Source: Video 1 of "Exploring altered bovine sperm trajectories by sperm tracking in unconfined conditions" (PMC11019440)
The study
The authors film frozen-thawed sperm from one bull in glass capillaries 200 µm deep, much deeper than standard 10–20 µm chambers, track the heads with their own MATLAB routine, and test how incubation time and the pesticide cypermethrin affect swimming.

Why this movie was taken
It is the untreated control (no cypermethrin) at the 10 min time-step, the earliest of three (10, 30, 60 min). Brightfield, 20X objective, no fluorescent marker; washed sperm in sperm preparation medium, in a sealed 0.2 x 2 mm capillary. Single panel, a 1 s cut (100 frames) of a 10 s recording at 100 frames per second. No scale bar or clock is printed. Coloured lines are computed head trajectories, classed by curvilinear velocity: blue slow (25–80 µm/s), green medium (80–150 µm/s), magenta rapid (above 150 µm/s). The lines are already drawn in the first frame; whether they cover only this cut or the longer recording is not stated. Cells judged immotile by the software were excluded from the analysis.

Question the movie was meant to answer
How do untreated sperm swim in a deep chamber, and what path shapes and speed classes are present?

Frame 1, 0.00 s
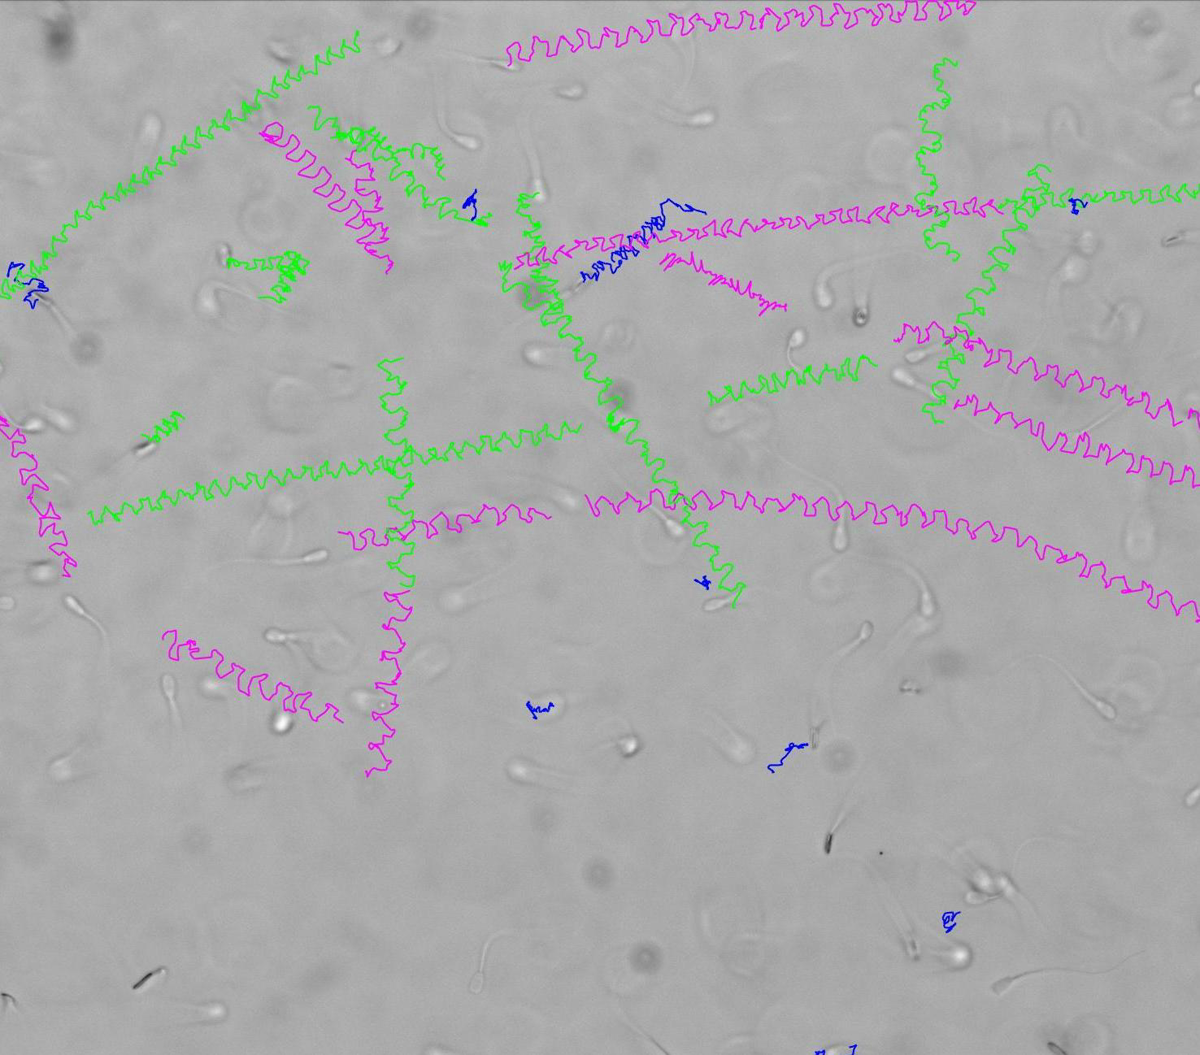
Each bull sperm pairs a flat, paddle-shaped head carrying condensed DNA with a long flagellum. In mammalian sperm generally, dynein motors burn ATP to slide the flagellum's microtubule doublets, and bends travelling toward the tail tip push the cell forward. The same beat swings the head from side to side, and many sperm also roll about their long axis. The 200 µm capillary leaves room for rolling and three-dimensional swimming that thin chambers restrict, and this untreated sample sets the baseline for incubation and cypermethrin.

The population is already mixed. Rapid and medium tracks are mostly long, nearly straight or gently curved, with a regular zigzag, as expected when a steady beat combines net progress with head swing. A few medium paths bend or double back, while all but one of the slow tracks stay within about two head lengths, so those cells wobble with little progress, perhaps because they are weakened or tethered; the exception stretches about six head lengths. Many heads carry no track; some are probably immotile after freeze-thaw, others simply not followed. Sharp and blurred heads show cells spread through depth, and broad and narrow, edge-on profiles show differing roll orientations. This still cannot show who is swimming now, or in which direction.

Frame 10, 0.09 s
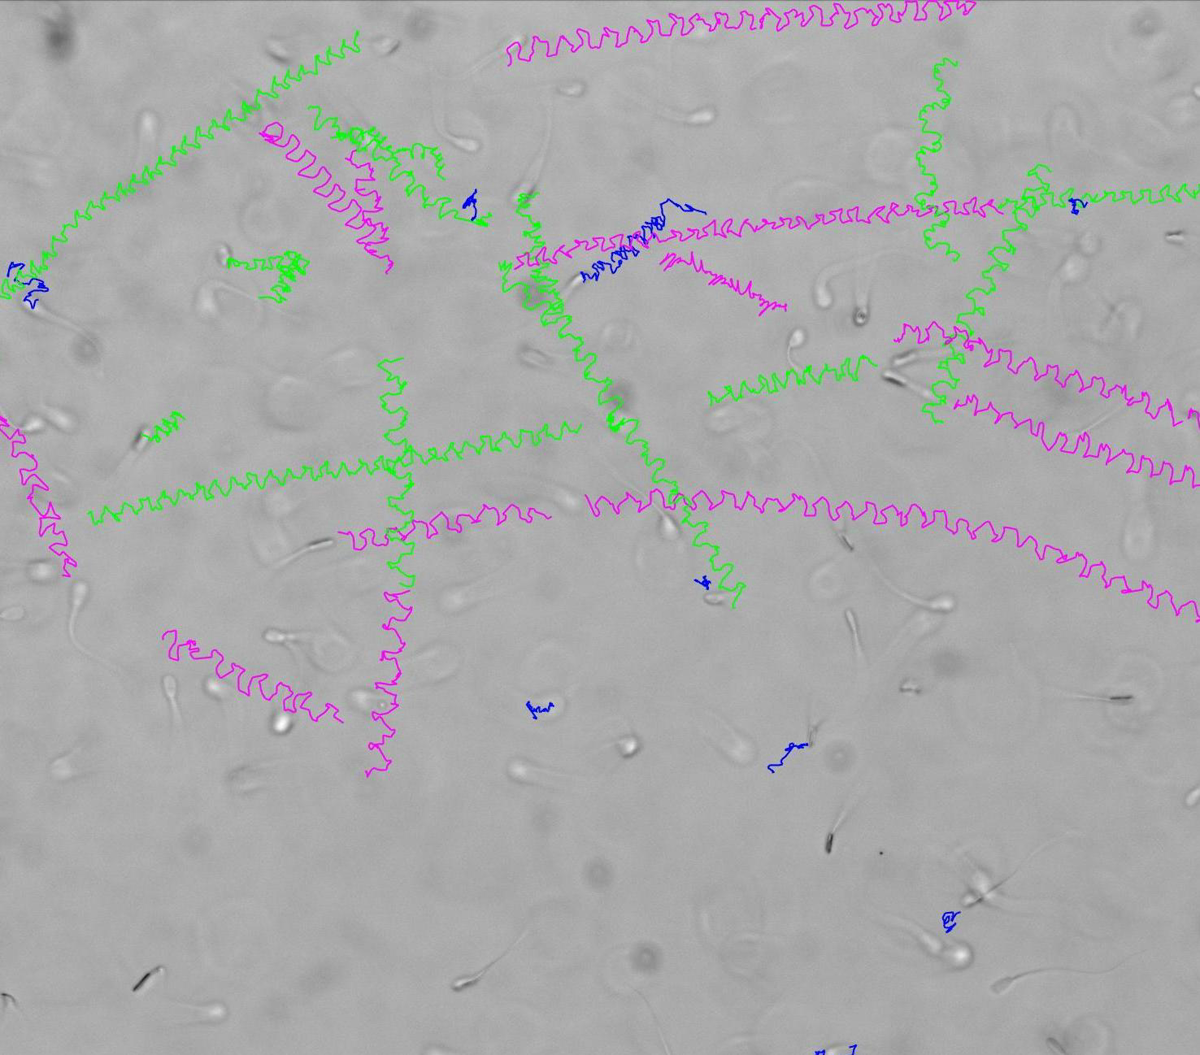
The motile sperm are turning their flat heads about the long axis as they beat, an angular motion that is quick compared with their forward progress. A head near the middle of the field goes from broad and pale to narrow and dark within 0.03 s, broadens by 0.06 s and is edge-on again at 0.09 s; two neighbouring cells do much the same. If this is continuous rolling, each edge-on view marks half a turn, giving roughly 8 turns per second, but back-and-forth rocking would look similar. Flagellar bending out of one plane is probably what drives it.

Other heads swing sideways as their tails reorient, while net advance is at most about a head length. Several cells stay put with unchanged profiles, including two held edge-on, so they are probably immotile or stuck. Some turning, swinging cells carry no track, so lack of a track clearly does not mean immotility.

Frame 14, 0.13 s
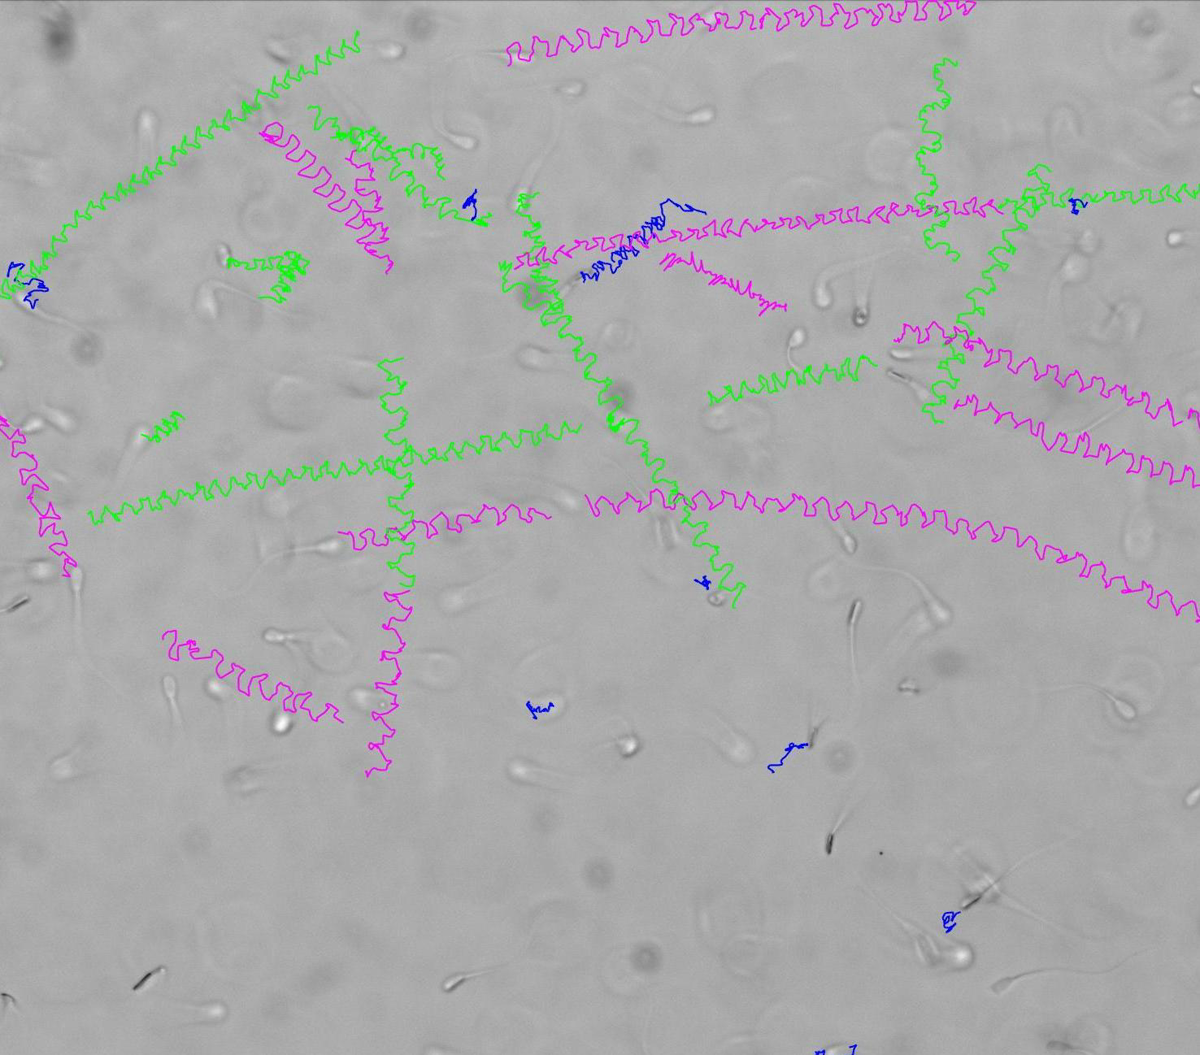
The motile sperm keep turning their flat heads as they advance, and each pass through edge-on takes a short but finite time. The cell below the mid-left medium track is dark at 0.09 s, briefly lightens, and is dark again at 0.11 s before becoming broad and pale by 0.12 s. Its profile stays narrow throughout, so this is best read as one edge-on pass lasting about 0.03 s, some 0.07 s after its previous one. That fits roughly regular rolling, or rocking; head profile alone cannot decide. At right of centre, the upper of two neighbours broadens by 0.10 s while the lower is still edge-on, so cells are out of phase, as expected if each flagellum sets its own rhythm.

The first of these cells moves about half a head length toward the near end of a rapid track, tail trailing, so that line probably records swimming still to come. Another sperm, present at the left edge since about 0.06 s, comes further in. Near the lower right, a cell turns edge-on without visible progress, perhaps beating while tethered, whereas two fixed edge-on heads remain unchanged, consistent with immotility.

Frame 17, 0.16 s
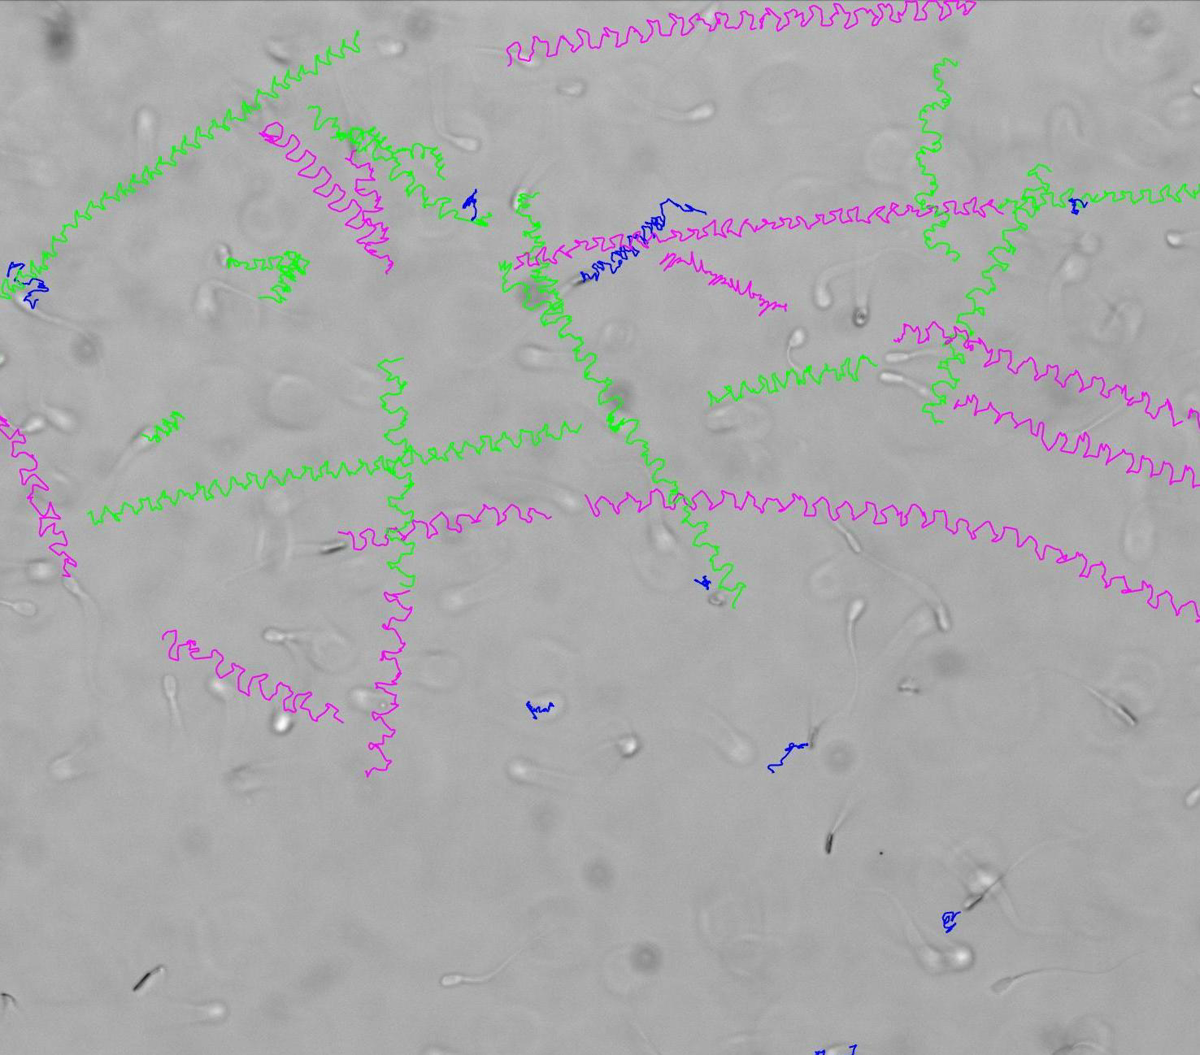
The motile sperm go through another phase of head turning, with very little forward travel. The cell approaching the rapid track at mid-left stays broad to 0.14 s, narrows at 0.15 s and is dark and edge-on at 0.16 s, about 0.06 s after the middle of its previous edge-on pass and close to the 0.07 s before that. Its turning is therefore roughly rhythmic, as expected if flagellar strokes pace it, though this still does not separate rolling from rocking.

Other sperm turn the opposite way: two neighbours at right of centre, a cell at the left edge and one near the bottom go from narrow to broad. The two neighbours broaden together, but over so short a time this could be chance rather than fluid coupling between their tails. Below the left-hand rapid track, a cell's flagellum sweeps from nearly straight to curved, direct evidence of an active beat. Two edge-on heads lower down remain unchanged, still consistent with immotility.

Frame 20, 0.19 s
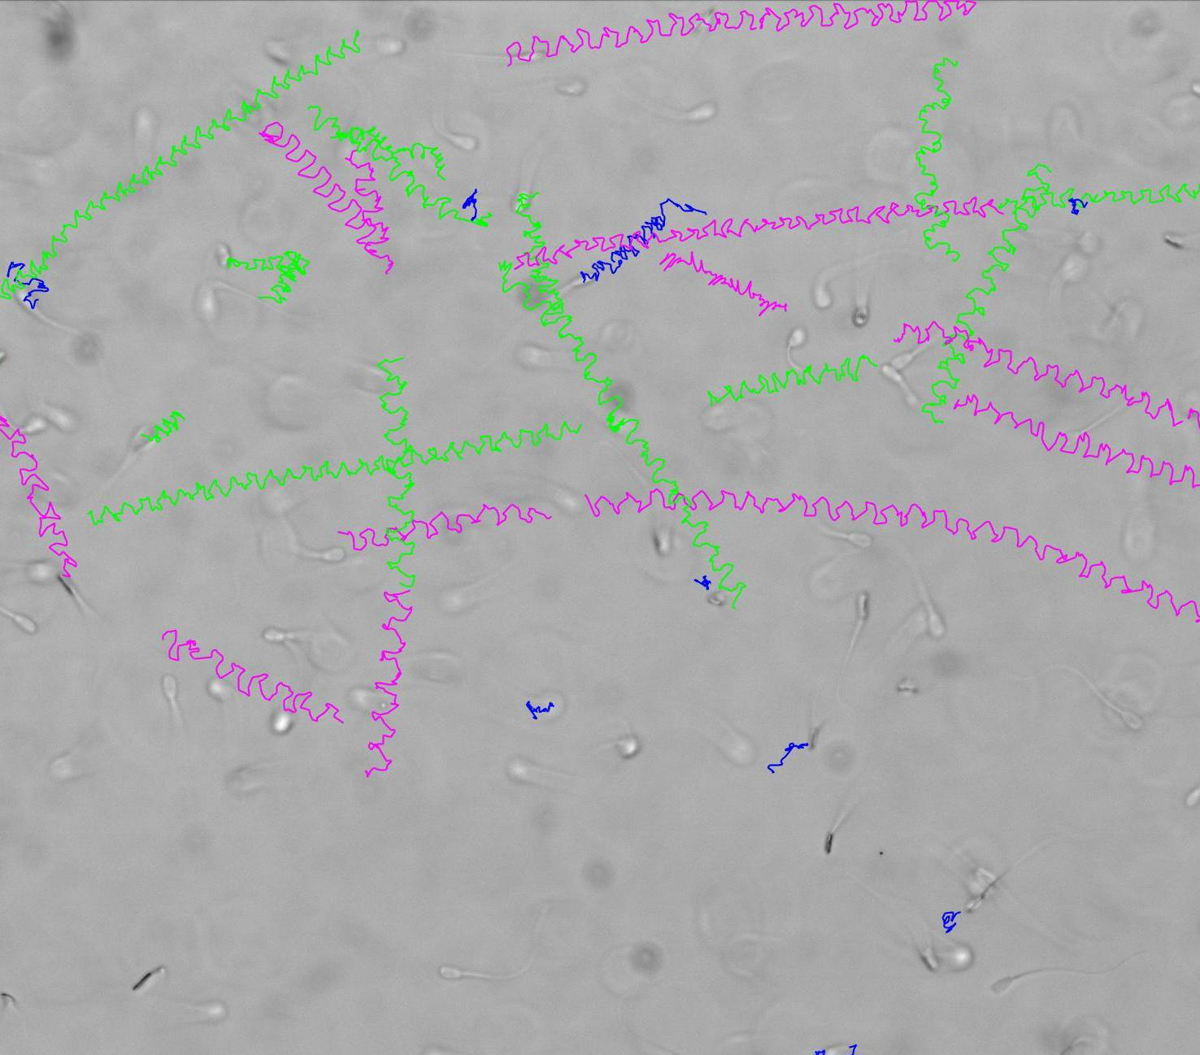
The motile sperm turn their heads in quick flips separated by pauses, and the flips go with changes in tail shape. The cell approaching the mid-left rapid track goes from edge-on at 0.16 s to broad by 0.17 s, then stays broad to 0.19 s. Meanwhile its head swings sideways without clear net advance and its tail bends from nearly straight into a curve. This fits turning driven by individual flagellar strokes, though a single brief swing cannot separate rolling from rocking.

Below the left-edge rapid track, another cell stays pale to 0.18 s and is edge-on by 0.19 s. Farther right, some heads narrow as others broaden, so the cells remain out of phase. The two neighbours at right of centre now swing their heads together into a V, with tails splayed. Contact or fluid coupling could cause this, but independent beats crossing by chance could too. The two fixed edge-on heads are again unchanged, still consistent with immotility.

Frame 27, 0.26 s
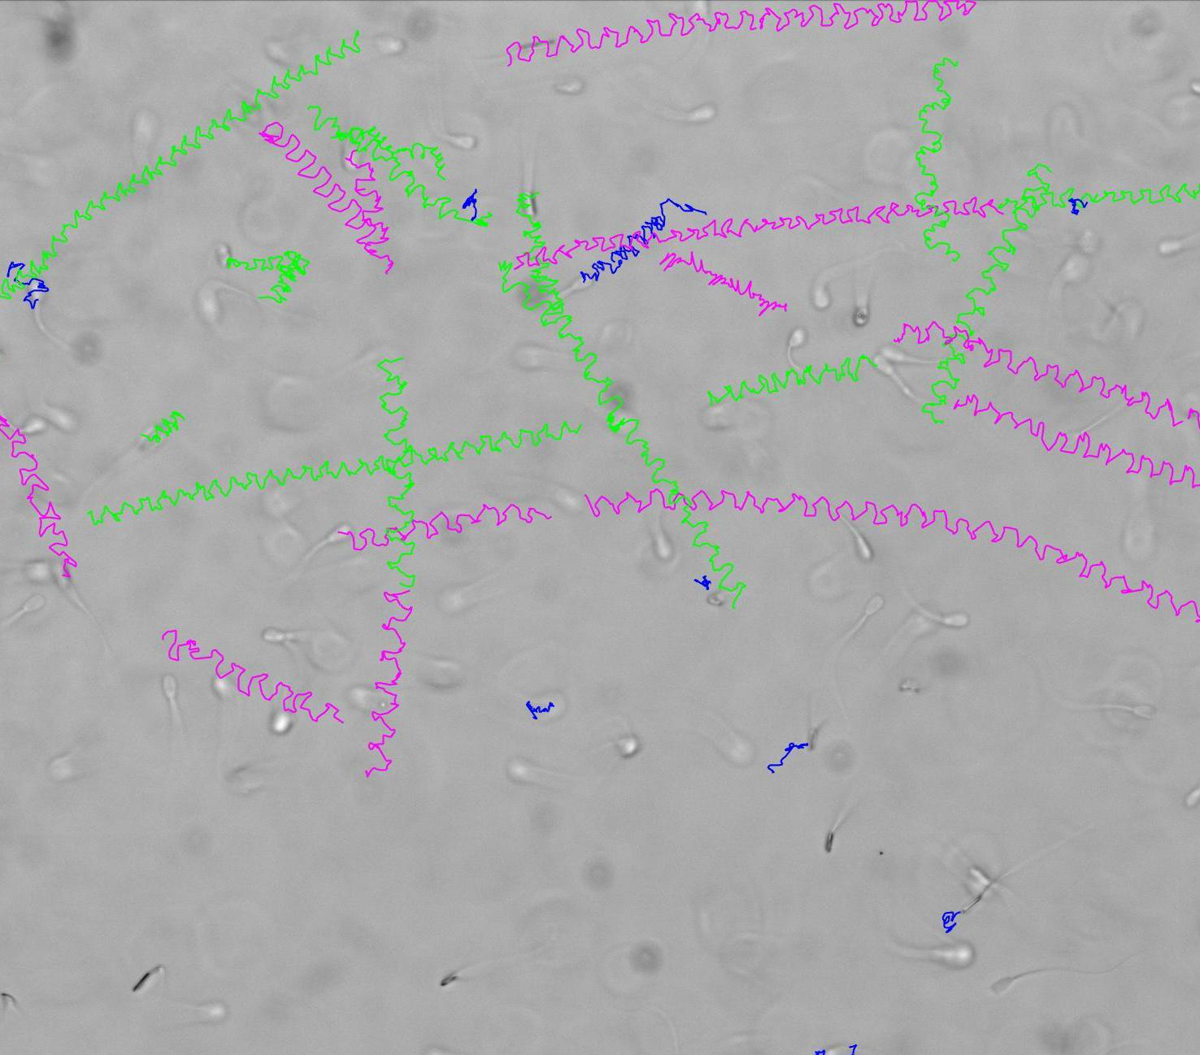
The flagella now go through another stroke, carrying sperm heads through wide sideways arcs as well as turning them about the long axis. Right of centre, two cells swing from steep to nearly horizontal as their tails reorient. Above them, another head flips edge-on at 0.22 s, is broad again by 0.24 s, then swings steeply downward. Its neighbour, edge-on at 0.19 s, quickly broadens and stays broad while its tail goes from curved to straighter.

Two widely separated cells, one on the upper central medium track and one near the bottom, are edge-on around 0.20 s and again by 0.25–0.26 s. Such repeats fit stroke-paced turning, whether rocking or half-turn rolling. The interval need not be a whole beat: in bull sperm imaged in 3D, two rolling events form one roll cycle, one with the head's rise and one with its fall (PMC6023239). The bottom cell hardly advances in this interval but has moved about one and a half head lengths since the start.

The mid-left sperm's head now appears to reach the near end of its rapid track, supporting the idea that the line records later swimming. The paired neighbours keep their heads together, making contact somewhat more plausible. The two fixed edge-on cells remain unchanged.

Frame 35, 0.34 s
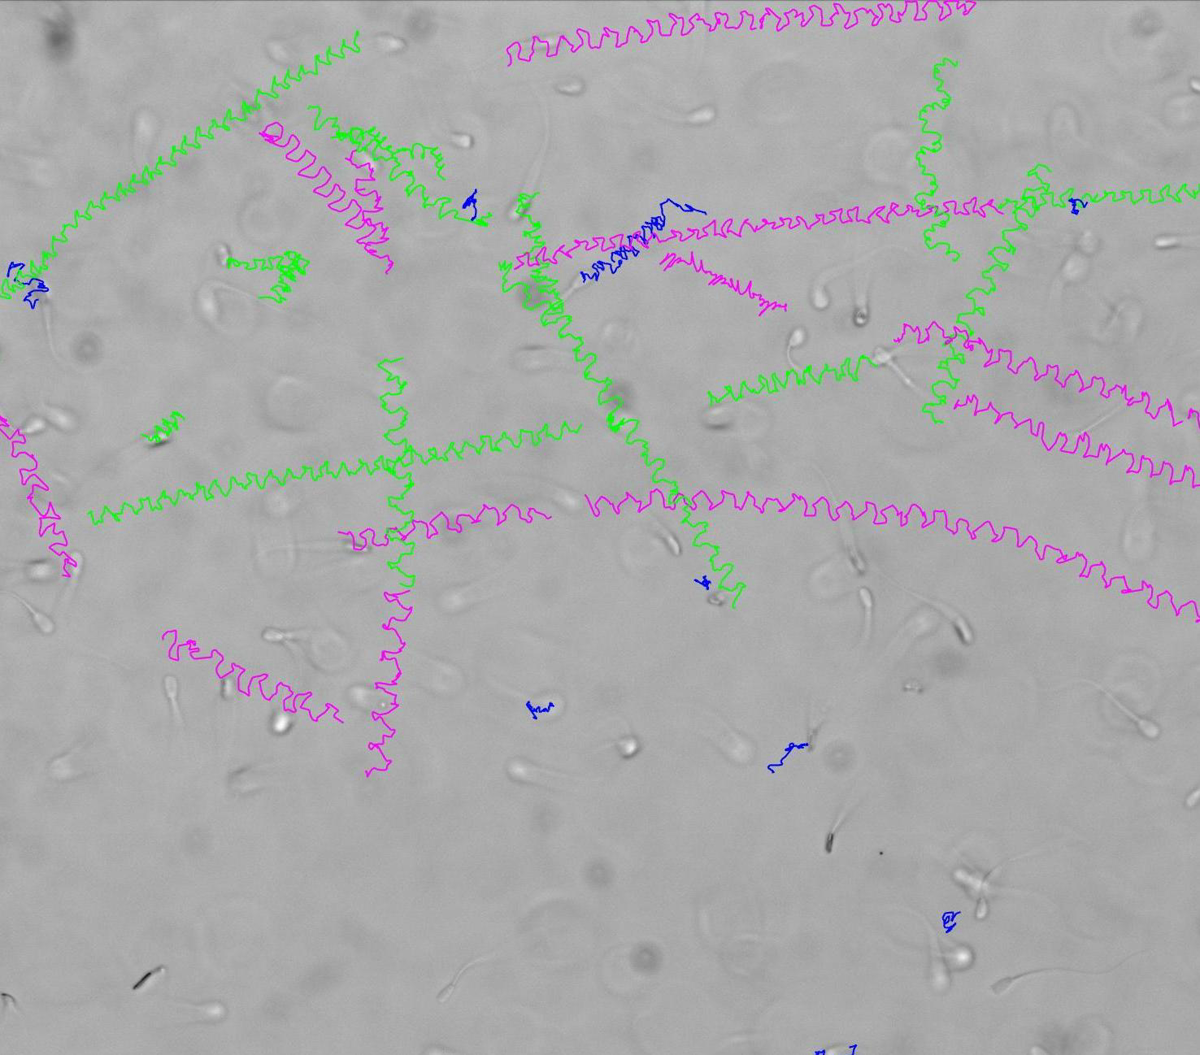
Several flagella now complete strokes that carry their heads along the drawn paths. The mid-left sperm flips edge-on at 0.27 s, broadens by 0.29 s, then moves about a head length along the first zigzags of its rapid track by 0.34 s as its tail swings nearly level behind it. This makes it more likely that the line records swimming during this recording. The left-edge sperm, which had already met the lower end of its rapid track before 0.20 s, moves further up it, tail trailing.

At the short medium track, another sperm is edge-on at 0.27 s, broad in between and edge-on again at 0.34 s. That 0.07 s gap exceeds the roughly 0.05 s seen earlier, so cells probably beat or turn at different rates. Its short path shows that curvilinear speed counts side-to-side head motion, not just progress, although tracking may have ended early.

Right of centre, heads swing again, while the paired neighbours stay together. The two fixed edge-on cells remain unchanged.

